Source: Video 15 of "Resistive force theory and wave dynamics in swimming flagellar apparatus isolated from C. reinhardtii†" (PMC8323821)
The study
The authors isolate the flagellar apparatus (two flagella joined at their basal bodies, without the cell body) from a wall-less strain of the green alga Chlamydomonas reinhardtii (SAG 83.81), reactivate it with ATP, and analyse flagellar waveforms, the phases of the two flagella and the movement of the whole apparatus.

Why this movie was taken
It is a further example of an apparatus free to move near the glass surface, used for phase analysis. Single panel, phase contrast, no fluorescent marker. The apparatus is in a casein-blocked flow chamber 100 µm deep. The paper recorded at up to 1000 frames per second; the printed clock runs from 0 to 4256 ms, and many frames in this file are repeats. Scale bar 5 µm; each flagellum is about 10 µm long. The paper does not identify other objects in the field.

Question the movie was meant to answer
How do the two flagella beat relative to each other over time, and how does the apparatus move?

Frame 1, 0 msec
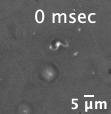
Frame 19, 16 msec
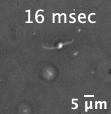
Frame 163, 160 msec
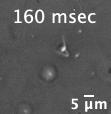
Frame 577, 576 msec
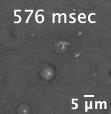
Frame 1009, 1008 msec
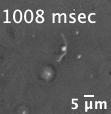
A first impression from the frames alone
The apparatus turns toward its faster flagellum, so the slower, more deeply folding flagellum seems to win the torque balance. Seen in frames: with the beat in view, the base moves toward the convex side. The slow flagellum starts on the left and the fast one on the right, and the pair turns counterclockwise (0-160, 850-1008, 1712-1920, 2640-2792 and 3440-3648 ms), so its heading swings toward the fast flagellum's side. On the other face (about 480-576, 1290-1370, 2136-2280, 3016-3168 and 3848-4008 ms) both the apparent turn and the hook direction are reversed, so the turn is still toward the fast flagellum. If both flagella had the same waveform, the one with more strokes per second should push harder and turn the pair away from its own side. Inference: thrust or torque per stroke must be larger in the slow flagellum, perhaps because of its deeper fold and wider sweep, by more than the frequency ratio of about 1.3. Stroke size rather than stroke rate may therefore set the steering direction. The notes report the turn but not this apparent contradiction.

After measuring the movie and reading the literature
Isolated flagella pair turns toward its faster flagellum
In this one movie, a pair of algal flagella cut free from the cell turned toward the flagellum that beats more often in every tumbling cycle; the source paper plots the same in two other pairs and models it as a larger wave in the slower flagellum, a cause not tested here.

What could not be tested comes first: I did not measure the force or torque of either flagellum, so why the slow one wins is inference. The images are small, kept at 4-6 frames per beat, and often out of focus.

The turn itself is seen. Two flagella, joined at the base without a cell, beat at about 21-22 and 29-30 Hz. When one face of the beat is toward us, the pair turns counterclockwise in 5 of 5 complete stretches; when the other is, clockwise in 5 of 5, in all four masks. A 3D fit gives a beat-plane turn toward the fast flagellum in 4 of 4 masks and both halves of the movie. This is one apparatus. Most of its rotation is a roll about the flagellum-to-flagellum axis, so the first reader's plane turn is only part of the motion.

Some measurements went the other way. A first fit using flagellar brightness for heading had the opposite sign and fitted poorly. On the fast side the strongest line is usually the slow frequency, which I read as shaking of the base; the fast line sits on that side in 7 of 8 comparisons.

The puzzle is real in a planar drag model: with equal waves, 22 and 30 Hz flagella turn the pair toward the slow side. A slow wave about 1.2 times larger cancels this, and 1.3-1.45 times would match the measured rate. The slow flagellum does swing more on the clearer face, 1.25-1.67 times in 4 of 4 masks. But the paper's curvature maps of another pair show no obviously weaker bending in the fast flagellum; its slow wave seems to run nearer the tip. Larger stroke effect in the slow flagellum is likely; larger bending amplitude is only a candidate.

None of this is new in kind. The paper plots two other pairs, 22.5/26.25 and 23/27 Hz, with the slow flagellum outside the turn in 2 of 2. Its measured rotation peaks at the slow frequency. Fig. 8 shows that equal waves let the faster flagellum set the turn, while a larger wave in the slower one reverses it. Intact cells are known to steer by beat amplitude. The five other movies I opened are simulations, so no other experimental movie was tested.

What is left is a third example, in a tumbling pair. The file is probably Video 16 rather than 15 (inference).

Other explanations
1) Tilt projection alone. For: strong tumbling; screen turns of both signs. Against: constant-sign beat-plane component in 4 of 4 masks; 2 of 2 planar examples in the paper agree. About 10%.
2) Non-planar beat or unequal junction angles set the rotation. For: the roll dominates; the paper says the grafting angle matters. Against: equal junctions of 180 or 90 degrees give the same model sign; unequal ones not tested. About 15%.
3) The slow wave differs in another way, such as travelling further to the tip. For: Fig. S4. Not measured here. About 20%; it keeps the slow flagellum as winner.
4) Wall drag or attachment. For: stays in one region. Against: smooth circulation and both flagella leaving focus; no direct test. About 5%.
5) Fast and slow swapped after a flip. Against: 7 of 8 per-face comparisons. About 5%.

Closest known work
Nearest, opened: PMC8323821, the source. Same preparation, same turn in two plotted pairs, and the amplitude-over-frequency mechanism in its model. Left over: one more pair, while tumbling in 3D. PMC11098555 (passages opened): intact cells steer by modulating beat amplitudes differentially; differs in being synchronised and on a cell body. PMC3973360 and PMC5680276 (search abstracts only): cis/trans differences in pipette-held cells; sperm rotation set by waveform.

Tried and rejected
Brightness-based heading (opposite sign, R2 0.55), replaced by base velocity. Short-window frequencies on the fast side: cross-talk. Swing sizes on face B: in the two positive-brightness masks the slow-side angle is meaningless (65-94 deg) because that flagellum is dark and out of focus. Static curvature as sole cause: no reversal up to 1.5 times. Force theory on traced centrelines, and swapping frequencies between measured waveforms: not run, unreliable at this resolution. Five other movies opened were simulations; two resemble Fig. 8D and 8C.

